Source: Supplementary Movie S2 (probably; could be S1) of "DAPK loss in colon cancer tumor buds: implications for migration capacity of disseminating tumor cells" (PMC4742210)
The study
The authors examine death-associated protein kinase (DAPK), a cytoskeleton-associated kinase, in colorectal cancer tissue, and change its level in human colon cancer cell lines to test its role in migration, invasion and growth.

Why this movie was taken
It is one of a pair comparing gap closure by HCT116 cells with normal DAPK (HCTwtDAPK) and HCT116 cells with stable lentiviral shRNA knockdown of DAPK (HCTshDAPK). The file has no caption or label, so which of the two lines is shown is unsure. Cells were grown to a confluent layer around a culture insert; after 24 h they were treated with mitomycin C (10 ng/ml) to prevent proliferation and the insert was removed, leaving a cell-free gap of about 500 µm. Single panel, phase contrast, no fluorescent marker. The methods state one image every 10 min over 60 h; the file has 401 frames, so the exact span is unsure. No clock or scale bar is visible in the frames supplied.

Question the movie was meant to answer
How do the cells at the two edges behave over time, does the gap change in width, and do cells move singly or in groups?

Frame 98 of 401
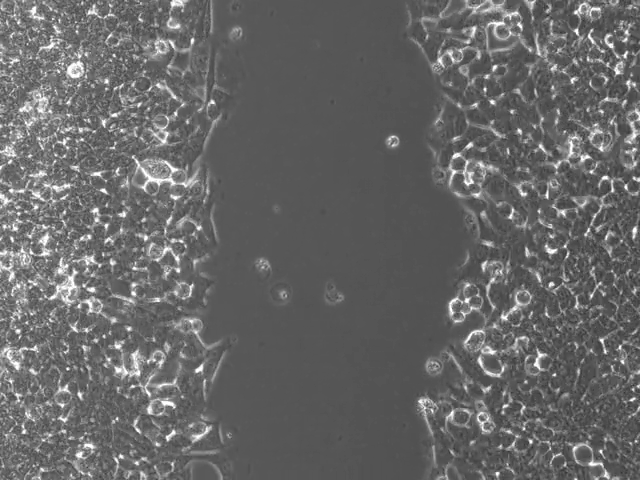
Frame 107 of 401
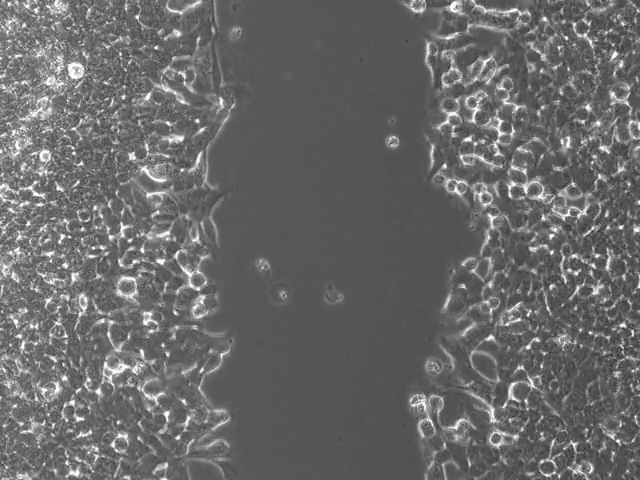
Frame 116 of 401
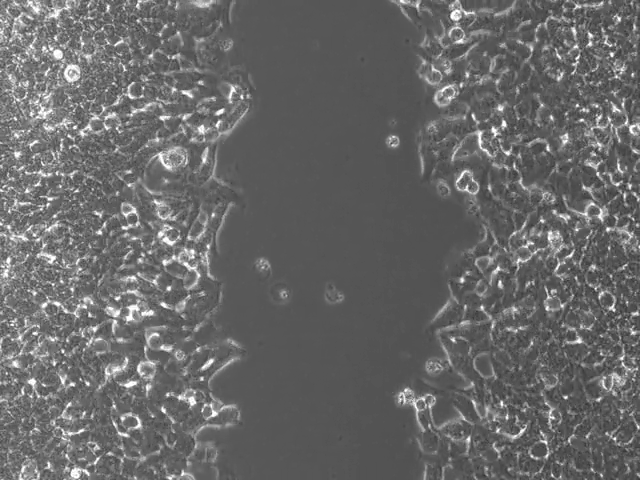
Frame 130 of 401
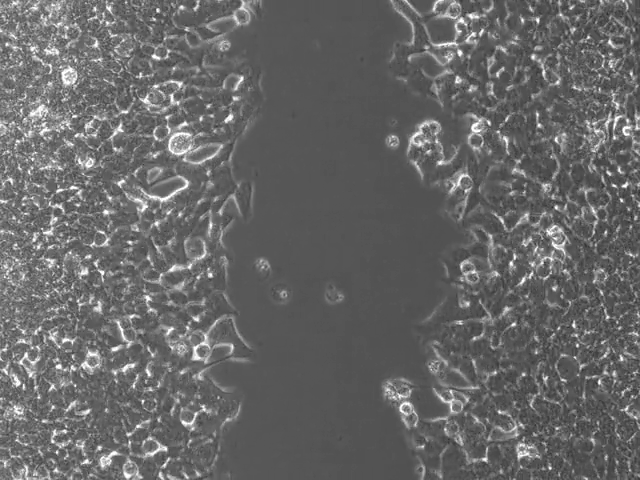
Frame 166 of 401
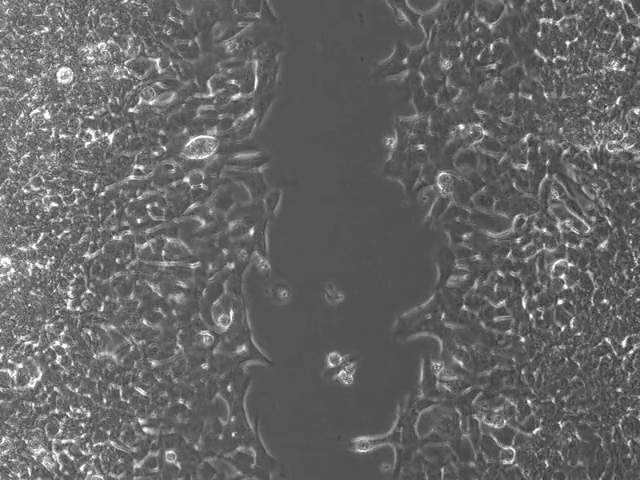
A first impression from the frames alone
The rear of the left sheet may reverse and move away from the gap while its front still advances. Seen: this body moves toward the gap by very roughly 50-60 µm up to about frames 98-107 (scaled to the nominal 500 µm gap). It then stalls and travels back, past its starting position, almost to the field edge by about frame 321. The fastest return is around frames 172-218. Over the same frames, unspread bodies stuck in the gap keep the same position, so stage drift does not explain it. The left front keeps advancing meanwhile. Inference: if the body reports the cells beneath it, the tissue between the front and rear is being stretched. A rear pulled by contraction, or pushed back by crowding, would help explain late slowing and poor follower supply. The notes do not describe this. The weakness is that one body on the surface could roll or crawl independently; a second round body nearer mid-height only hovers near the field edge.

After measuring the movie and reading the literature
Drifting round body, not a retreating cell sheet
One bright round body among the rear cells beside a closing gap does turn back and travel away from the gap, but the cells around it almost stop rather than retreat with it, so it is not a reliable tracer of the sheet.

What could not be tested comes first: there is no nuclear label or depth, so what the body is, and why it moves, is unknown. The evidence is one body in one movie.

The path the first reader saw is real. The body moves about 38 px toward the gap by frames 101-111 and then about 64 px back by frame 321, fastest in frames 151-220, with pauses and short forward runs. A body stuck in the gap stays within 3 px, so the stage did not move. The upper left front still advanced until about frame 200 and then levelled off, so "still advances" holds for only part of the range.

Does the body report the cells around it? It does not. In 5 of 5 windows in frames 151-225 the surrounding texture moved between +0.02 and -0.15 px/frame while the body moved at -0.42 to -0.92. An imposed backward shift was recovered, and no fixed image pattern hides motion. Tracking 197 features near the body gave -0.07 against -0.64 px/frame, with 1% as fast as the body. That small value is nevertheless backward, and counts against a tissue wholly at rest.

Other bright objects in the left rear share no common course: in frames 151-220, 9 of 28 went toward the gap and 13 of 28 away, only 2 of 28 by 15 px or more, one of them the body and the other near it. In frames 221-320 the lean is backward, 25 to 14 here and 55 to 20 in the companion, but the median speeds are only -0.03 and -0.06 px/frame. The companion also holds single objects that run back 15 px or more, which fits independent wandering.

Over frames 101-320, 1 of 3 strips of the left rear, the upper one, moved back 9-17 px, while the middle was still and the bottom went slightly forward. Holes open behind the upper front from about frame 183 and one rim recedes. This may be slight local spreading, but a companion strip reached -7 px, so it is near the noise. Contraction, crowding and poor follower supply were not tested.

The paper, read to the end of Methods with Figs 2-4 and S2-S3, plots gap width and edge appearance only. The nearest opened paper, PMC5990758, already reports slowing with density and backward-travelling waves under mitomycin C, and removes bright dead or extruded cells from its images. The reversing rear is an artefact of using one body as a tracer, and nothing new is established.

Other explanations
1. Whole rear of the left sheet reverses by 50-90 µm (the reader's reading): about 0.03. For: the body's path. Against: 2 of 3 strips zero or forward; texture -0.07 px/frame.
2. A small local backward shift in the upper left strip, in addition to independent body motion (not exclusive): about 0.5. For: top third -9 to -17 px for start x 30-130 (SE about 2) with a fixed substrate mark; holes open behind the front from about frame 183 and one rim recedes, x 173 to 144, frames 185-238. Against: 1 of 3 strips; common shifts of 0.1-0.2 px/frame between time bins; a companion strip reaches -7 px too; a rim receding may be hole growth or cell spreading. Pulling, recoil or crowding were not tested.
3. A thin upper layer flowing back over a still lower one: about 0.08. For: dense, bright rear; one neighbour also goes back. Against: 9 of 28 tracks go the other way. No depth information.
4. Stage drift or splice: below 0.01.

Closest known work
Nearest: PMC5990758 (opened by passages). MDCK sheets advancing under mitomycin C: velocity falls with density, velocity waves travel backward from the front, some regions have negative velocity, and dead or extruded cells are bright spots removed by thresholding. Same: slow dense rear; bright bodies not treated as tissue. Differs: cells, geometry, no single-body reversal. 
PMC3167843 (opened by passages): sheets retract away from a new edge when adhesion is cut, over more than 100 µm, by PIV. Differs: minutes after trypsin, not late in closure. 
PMC4109844: not opened (abstract opening only). 
Left as new: nothing established.

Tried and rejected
Drift as cause. Lockstep of body and tissue. Blindness of the flow measure: imposed shift recovered and no fixed pattern. My first report said neighbours moved in mixed directions and that the companion had no comparable body; a check's printout had been cut before the companion, so both were recounted in a check and corrected: backward runs of 15 px or more do occur there. A check failed on a code error. Discarded: a check track after about frame 195, other gap-body tracks once cells reached them, front position after about frame 220. My earlier statement that the body moved twice as fast as tissue going forward holds only on average (+0.49 against +0.26); in frame 41's window the body was slower (0.04 against 0.35).

